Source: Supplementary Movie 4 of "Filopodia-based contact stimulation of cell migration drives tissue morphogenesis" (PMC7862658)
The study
The authors remove developing testes from Drosophila pupae, keep them alive in culture and film the nascent muscle cells (myotubes, small multinucleate cells made by myoblast fusion) that spread over the testis surface to form its muscle sheet. They test what controls this movement using drugs, gene knockdown and laser ablation.

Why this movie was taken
It is part of the basic description of untreated myotubes, with no knockdown or drug. The driver beatVC-Gal4 switches on two green reporters in a mosaic, so that single cell outlines can be told apart from their neighbours: LifeAct-EGFP, which labels filamentous actin, and a nuclear GFP, which labels nuclei. Both appear in the same grey channel, and brightness differs between cells. Single panel, close-up, spinning disc z-stacks of a pupal testis in culture (about 33 h after puparium formation). The printed clock runs from 0 to 60 min over 31 frames, about 2 min apart. Scale bar 30 µm. The direction of the testis tip is not marked in the frames.

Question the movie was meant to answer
What shape do individual myotubes have, what protrusions do they make and where on the cell, and how do these change over time?

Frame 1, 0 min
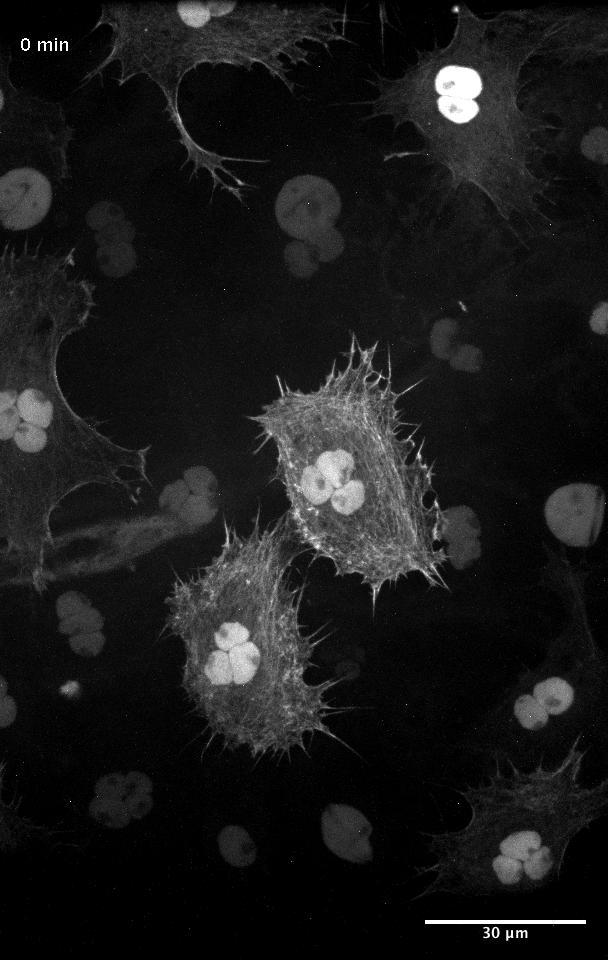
The testis surface is being covered by nascent myotubes, small syncytia made by myoblast fusion that must spread as a sheet and later form the muscle coat around the organ. Such cells generally advance by polymerising actin into protrusions, gripping the substrate and neighbours through adhesions, and pulling with actomyosin. The movie asks which protrusions these cells make, where, and how long they last.

At the start the myotubes are already well spread, and no single front stands out. The two best-labelled cells each hold a central cluster of about three or four nuclei, confirming fusion. LifeAct shows long actin bundles running along their length, probably load-bearing, plus a finer meshwork near the margins. Spiky, filopodia-like protrusions project around most of the edge, rather than a broad lamellipodium on one side. The pair meet near one corner, where their protrusions come close or overlap. Other myotubes have smooth, concave edges between anchored-looking corners, suggesting tension, and one extends a thin process with a branched tip.

The dark areas are not necessarily gaps: faint nuclear clusters there indicate weakly labelled myotubes whose outlines are hidden. The large single nuclei probably belong to another cell type, perhaps pigment cells. Direction of movement cannot yet be judged.

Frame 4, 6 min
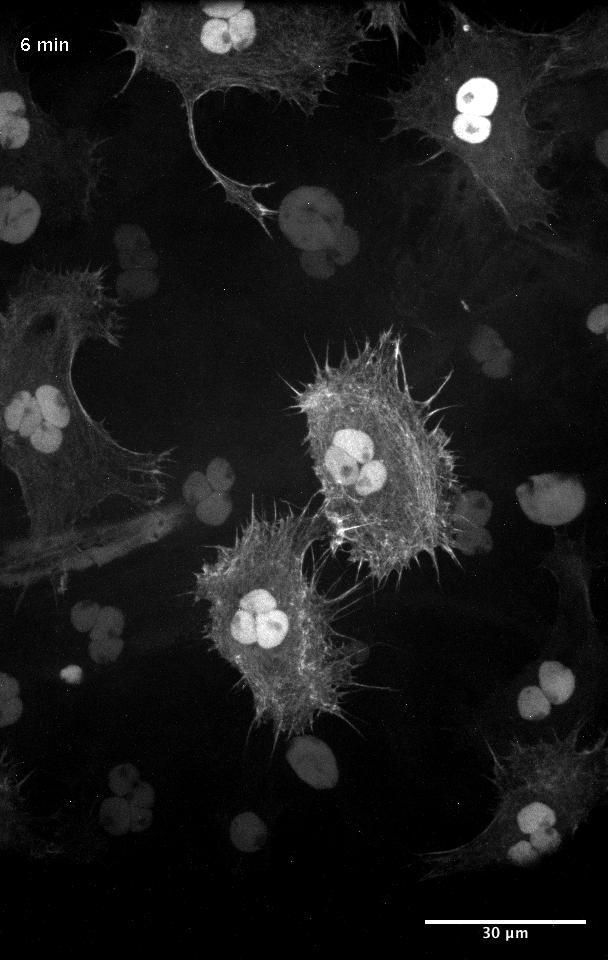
The myotubes are constantly rebuilding their edges while staying joined to neighbours. Spikes appear, bend or vanish between frames two minutes apart, yet the cell bodies and long actin bundles persist. The two bright myotubes draw slightly closer: their nuclear clusters approach by 1–2 µm, from about 37 µm, and LifeAct intensifies into bright foci and short bundles at their meeting corner by 4 to 6 min, beside a curved actin-lined edge. Filopodia probably caught the neighbour and recruited actin to a new or strengthened adhesion, although overlap in the projected stack could add to the brightness. The upper cell's perforated far margin also closes by 2 to 4 min, as if gaps between spikes were filled or withdrawn.

Nuclear clusters across the field share a sideways shift of about 3 µm, so sample drift may contribute and migration cannot yet be claimed. The upper clusters also move toward the lower ones and the reverse, so the shift is not purely rigid. Several large single nuclei move differently, one by about 15 µm, supporting the idea that they belong to a separate cell layer.

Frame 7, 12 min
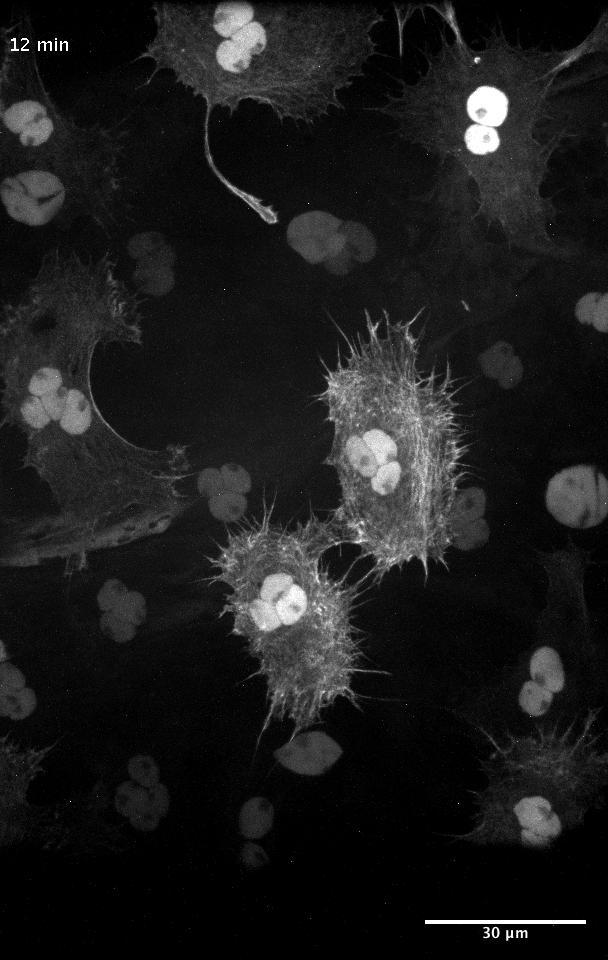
The two bright myotubes are consolidating their contact. The intense LifeAct foci at their meeting corner disperse by 10 min, yet the bridge remains and an actin-lined arch spans it. Beside the arch, filopodia from the lower cell now reach the upper cell's corner, framing a small opening. Their nuclear clusters draw about 3 µm closer, to roughly 33 µm. Clusters elsewhere also converge, but only enough to explain about 1 µm of this, so the bridge may be under actomyosin tension, although the movie shows neither force nor adhesion molecules. Both cells keep making spikes on their free margins, so contact has not shut down protrusion there.

The thin process of the upper myotube loses its side branches, and its tip becomes blunt and actin-rich while ending only about 4 µm from its earlier position. Some branches probably lost their grip, but the process as a whole did not collapse. The crescent-shaped cell keeps its smooth actin edge, which bows more deeply between its arms, again suggesting tension.

Upper nuclear clusters move down while several lower ones move up, and their spacings shrink by about 3%. Neither rigid drift nor rotation would bring clusters together from opposite sides, so cell rearrangement or a change in the shape of the cultured testis is likelier.

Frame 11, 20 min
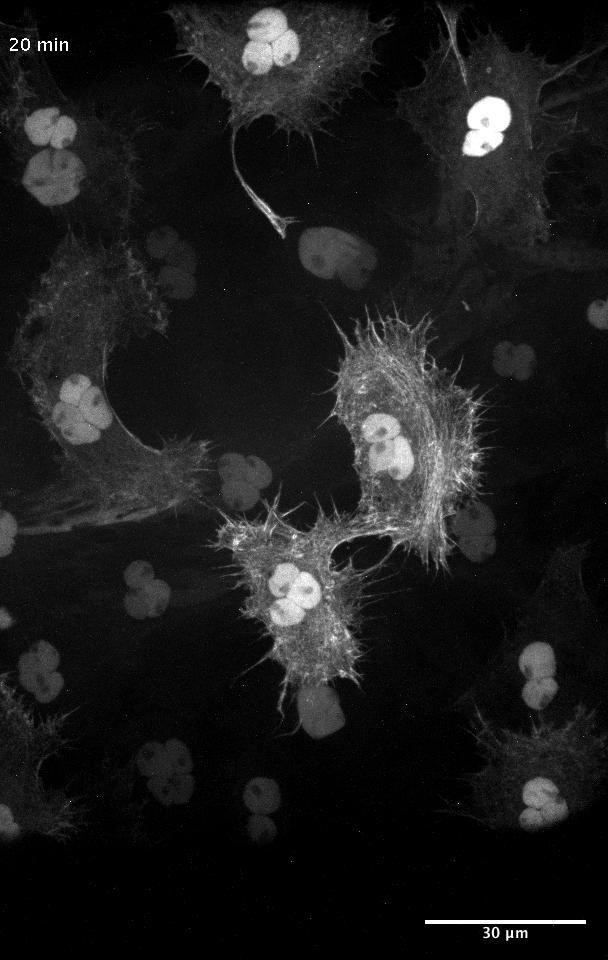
The two bright myotubes are remodelling their junction from many filopodial contacts into a stretched, actin-lined bridge. Between 14 and 20 min the opening beneath the arch widens to roughly 10 µm, the strands crossing it thin out, and LifeAct aligns into a smooth cable. The upper cell also bends: its long bundles bow into an arc and its inner margin turns smooth and concave, while spikes persist along its outer margin. Actomyosin tension between fixed adhesions probably shapes these edges, as in the crescent-shaped cell, but myosin is not labelled.

The lower myotube withdraws its far tip by several micrometres, leaving thin processes, perhaps retraction fibres, while its nuclei move only about 3 µm, much of it with the surrounding cells. Its filopodia keep turning over elsewhere.

The pair's nuclear clusters now stay about 32–33 µm apart, although spacings across the rest of the field shrink by another 4%, so the two bodies are not being pulled closer even as their surroundings compact. The upper myotube's thin process survives, its tip forking again about 3 µm from where it ended before, so it may still be anchored. Left-hand cells shift 3–5 µm inward and right-hand ones less, part of the same compaction.

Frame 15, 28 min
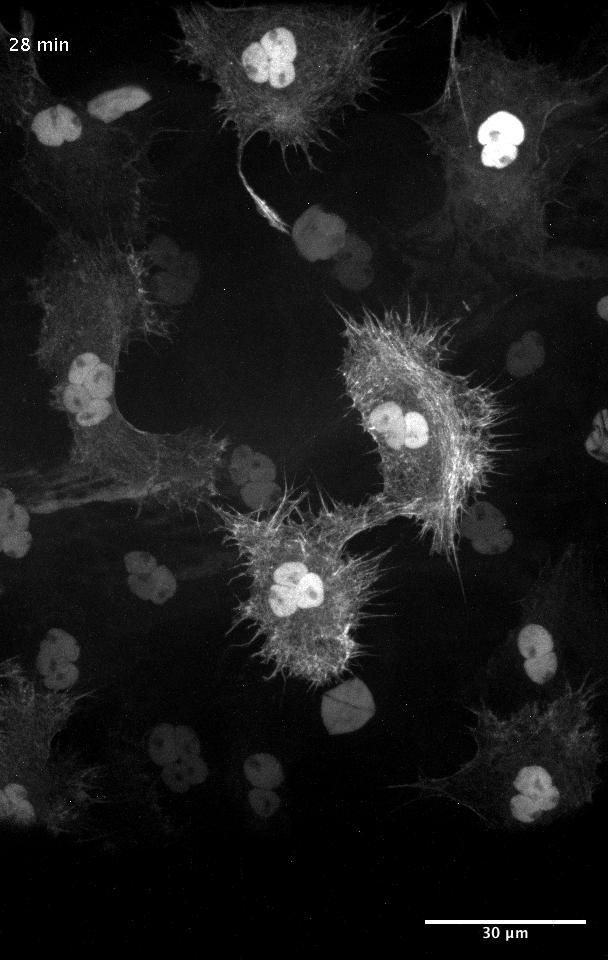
The bright myotubes are pruning their junction rather than separating. The lower strand framing the opening thins by 24 min and lets go by 26 min, leaving unattached filopodia and one actin-lined bridge. Their nuclear clusters move about 3 µm farther apart as this bridge lengthens, while clusters elsewhere still draw slightly together, so it probably carries more of the load, with weaker filopodial adhesions failing first.

The upper cell's long bundles splay at 24 min and gather again along its outer side by 28 min, while its nuclei turn and shift toward the inner margin; the cytoskeleton is probably rearranging around them. The lower cell draws in its trailing processes, and its far end becomes blunt, with LifeAct concentrating on one flank, so actin still assembles where the cell shortens.

Two longer protrusions grow. A myotube at the lower right pulls filopodia-tipped cytoplasm into a tapered process reaching roughly 9 µm farther. A cell beyond the upper edge of the field extends a straight, forked, actin-rich process across the upper-right myotube, its visible length rising from about 17 to 27 µm. One large single nucleus travels nearly 20 µm and flattens, further evidence for a separate, mobile cell type.

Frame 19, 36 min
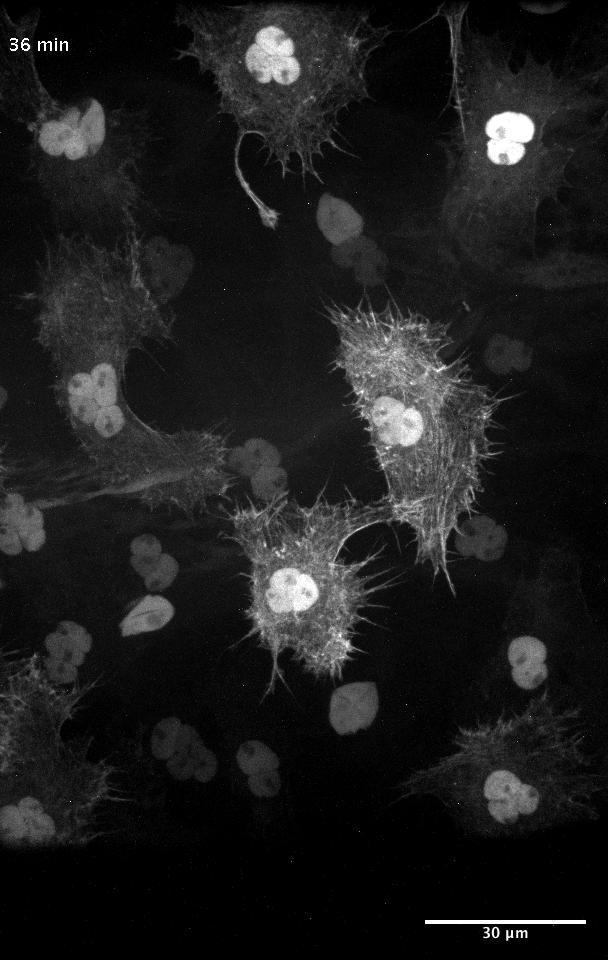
The upper bright myotube is unbending and redistributing its load-bearing actin. The dense bundle along its outer side fans out by 30 to 32 min, and by 36 min LifeAct shows many thinner, roughly parallel fibres spread across the lower half, with a brighter meshwork toward the opposite end. Disassembly of the thick bundle or sliding apart of its filaments could explain this. The fibres still converge on the spiky lower corner and the bridge, where adhesions probably anchor them. The bridge holds, and the pair's nuclear clusters stay about 35–37 µm apart, so the earlier separation has nearly stopped.

The lower-right myotube's nuclei move almost 5 µm toward its tapered process, farther than most neighbours, suggesting that the cell body is following its protrusion. The upper myotube's thin process instead shortens about 3 µm to a small knob. The long process lying across the upper-right myotube reaches about 29 µm by 34 min, studded with short side spikes, and then starts to shorten.

A large single nucleus appears by 32 min and travels about 8 µm in 4 min. Another comes to overlap a myotube's cluster, which in this projection is not evidence of fusion.

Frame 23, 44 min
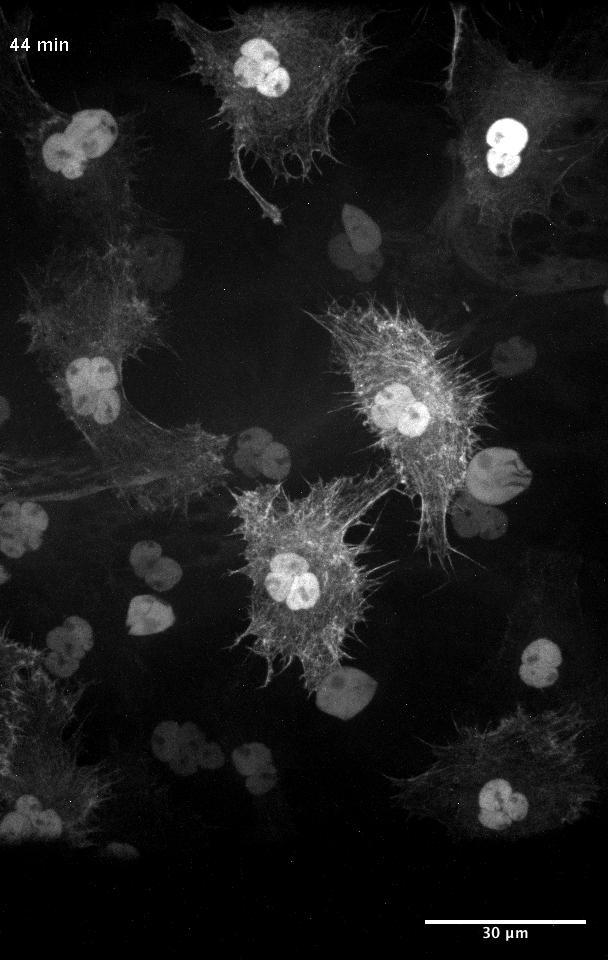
The bright pair keep one contact but concentrate it. The curved, arched bridge straightens into a narrow band of parallel LifeAct fibres, and the broad overlap on the upper cell shrinks to a small attachment by 44 min. Their nuclear clusters stay about 37–38 µm apart, so the bridge is straightening rather than stretching much further. Tension is a likely cause, helped by the lower cell spreading into the opening, where its filopodia now frame a smaller gap.

The lower myotube re-extends its far end by several micrometres, so the earlier shortening was reversible rather than committed retraction. The upper cell pushes a spiky corner outward at its far end from 38 min while its lower half narrows into a tail; its long fibres give way to a finer meshwork.

The top myotube's thin process straightens and shortens with its tip almost fixed, because the cell margin advances along it, suggesting an anchored end. Near the same cell's opposite margin, LifeAct puncta briefly form a small ring at 38 min and break up by 40 min. The long process across the upper-right myotube retracts from about 27 to 17 µm, so even long protrusions can be withdrawn within minutes.

A large single nucleus enters by 38 min, moves roughly 20 µm in 4 min, then backs away folded, perhaps pushed or squeezed within its own layer.

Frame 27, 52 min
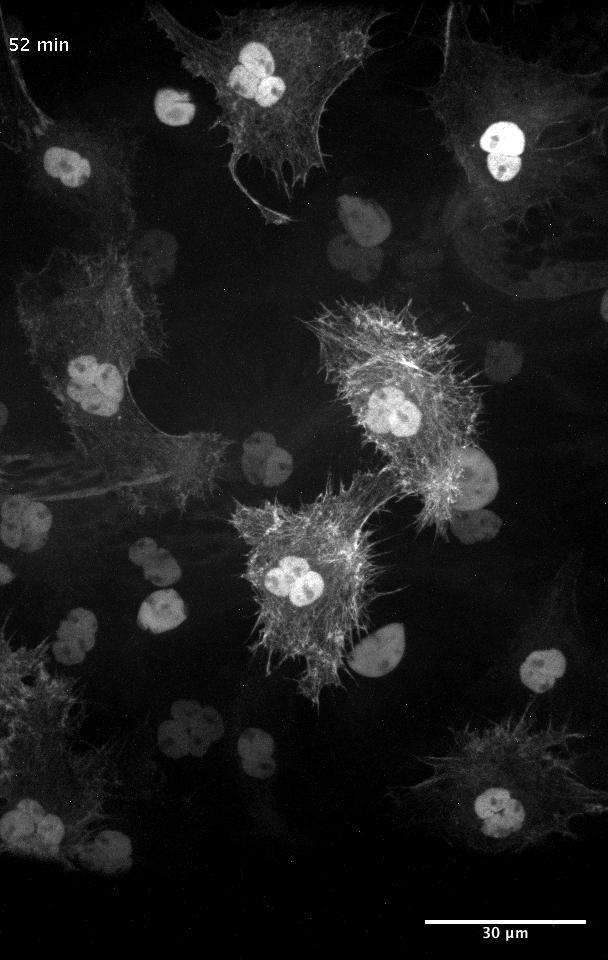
The bright pair are keeping their contact by reinforcing the lower cell's side and shedding the upper cell's tail. The lower myotube closes the small opening beside the bridge: its framing filopodia draw together, the hole shrinks by 48 min and is gone by 50 min, while LifeAct foci there become bundles along that flank. Cytoplasm probably filled in between the filopodia, turning them into a continuous edge. The upper cell's tail shortens by about 5 µm, mostly between 46 and 48 min, into a blunt tuft rich in actin, so its end grip probably failed. A dense bundle forms across this cell by 50 to 52 min, but the nuclear clusters end about 36 µm apart, at most 1–2 µm closer than at 44 min.

The top myotube replaces a spiky flank with a smooth, concave edge, again suggesting tension, while its thin process bends. Near one end of this flank, scattered LifeAct puncta assemble by 50 min into a ring about 4 µm across. Its centre is as bright as ordinary cytoplasm, so it is not an empty hole; a podosome-like adhesion or a collar around something pressing on the cell are possible.

The large nucleus overlapping the upper-left myotube's cluster moves about 15 µm away, which supports overlap rather than fusion.

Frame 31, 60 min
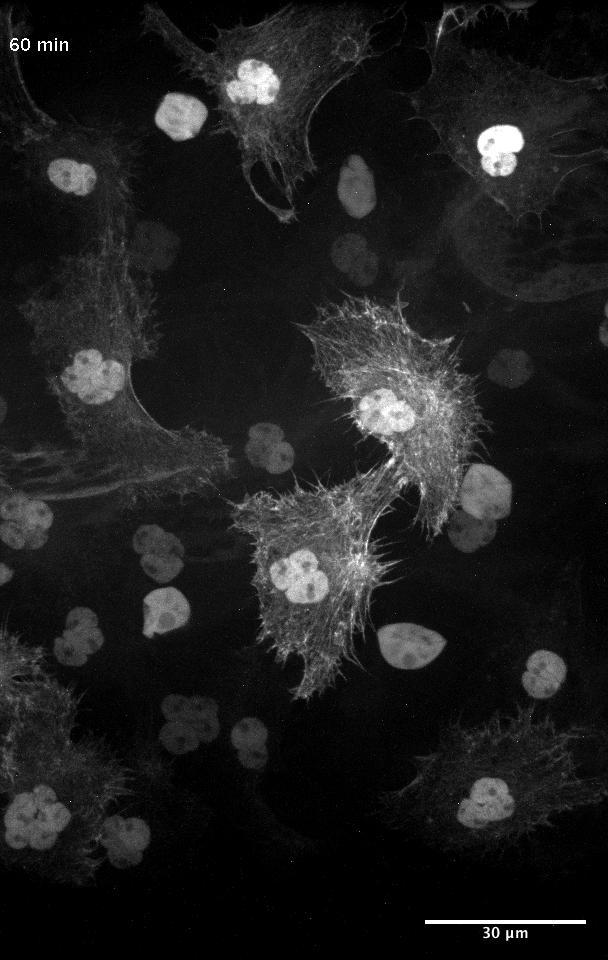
The bright myotubes keep their contact while each reorganises its actin around it. The junction now meets the upper cell's inner margin nearer its nuclei, with a compact LifeAct-rich attachment by 60 min. Old attachments may have let go as new ones formed, or the cell body may have slid past. The nuclear clusters close by only 1–2 µm, so tension here mainly reshapes the cells. The upper cell's transverse bundle thins to a fine arc but does not vanish, part of its far margin changes from spikes to a smooth concave edge by 58 min, and the cell bends again around the junction, with finer fibres along its outer side, so its earlier unbending was at least partly reversible. The lower cell gathers LifeAct into thick bundles on the flank beside the arch, still bearing free filopodia.

The top myotube puts out strands that reach the nearly fixed tip of its thin process, enclosing an opening. This supports an anchored tip, and similar framing preceded filling in the bright pair. Its ring of LifeAct puncta persists at about 4 µm across, so it is far more stable than the filopodia around it.

Over the hour, filopodia turned over around free and contacting edges in minutes, while selected contacts persisted and no cell kept one dominant lamellipodium.

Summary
Nascent myotubes spread over the testis as syncytia whose actin edges turn over quickly while cell bodies and selected contacts persist. Each well-labelled cell keeps its nuclei in one cluster. Filopodia probably probe and grip the surroundings, and actomyosin tension probably shapes the edges between adhesions, though neither adhesion molecules nor myosin is labelled.

The bright pair meet at one corner at 0 min, and LifeAct brightens there by 4–6 min. By 12 min an arch and several filopodia link them. The lower strand lets go at 26 min, leaving one bridge, which straightens and narrows by 44 min. Between 44 and 50 min the lower cell fills a small opening beside it. By 60 min the attachment is compact and nearer the upper cell's nuclei. Meanwhile the upper cell bends, unbends and bends again, and the lower cell shortens and re-extends.

Nuclear separation in the pair falls from about 37 to 32 µm by 16 min, rises to 37–38 µm by 36–44 min, then falls to about 35 µm. Nuclear clusters elsewhere converge by about 12% in the first 28 min and then nearly stop, while their mean speed drops from about 0.7 to 0.2 µm/min. The pair's early approach is therefore partly shared, but its later separation is local. Convergence is not rigid drift; cell rearrangement or a change in testis shape could cause it, and directed migration of the sheet is not shown.

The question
The movie answers this partly. Individual myotubes are irregular: polygonal, elongated, crescent-shaped or tapered, with shapes changing over tens of minutes (0, 28, 44 and 60 min). Filopodia-like spikes dominate, on free margins and at contacts, and appear or vanish between two-minute frames. Some cells add longer processes, retraction-fibre-like strands or smooth concave edges (12 and 28 min). One long process reaches about 29 µm across a neighbour at 34 min and is mostly withdrawn by 60 min; the top myotube's process instead keeps its tip nearly fixed from 20 min and shortens from about 25 to 15 µm, largely as the cell body advances toward it. No cell keeps one broad dominant lamellipodium.

The movie cannot establish a front–rear bias: the testis tip is unmarked, weakly labelled neighbours hide many contacts, and apparently free edges may touch unseen cells. Projection and two-minute sampling also prevent reliable filopodial lifetimes, and brief lamellipodia could be missed.

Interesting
First, filopodia may act as scaffolds for edge advance. They frame an opening that closes at 44–50 min, and the top myotube's strands enclose another by 60 min. I am moderately sure of the closure, less of the mechanism, because neighbouring strands could simply merge. In another movie of this study, a testis given the Arp2/3 inhibitor CK666 keeps large holes in its muscle sheet for hours, so branched actin may help closure. A membrane marker and faster imaging with and without the drug would test it.

Second, the crescent-shaped cell keeps a smooth, actin-lined concave edge for the hour, while its corners stay spiky. Tension between anchors could suppress protrusion locally, or a hidden neighbour could border it. Similar edges appear along a sheet margin in another movie of this study, and myosin light chain is found in filopodia and at the ends of stretching testis myotubes later, at 44 h (PMC5769643), so tension is plausible. Myosin and adhesion reporters and a laser cut of the edge would test it.

Third, the top myotube builds a ring of actin puncta about 4 µm across. It flickers at 38 min, then lasts from 50 to 60 min. The ring is clear; whether it is a podosome-like adhesion or a collar around an object is unknown. Adhesion markers and depth-resolved imaging would tell.

Fourth, large single nuclei travel up to about 20 µm in 4 min, folding or flattening, far faster than myotube nuclei. They probably belong to pigment cells, which cover the pupal testis while myotubes migrate beneath them (PMC5769643). The motion is clear, the identity is not. A pigment-cell marker would test this.

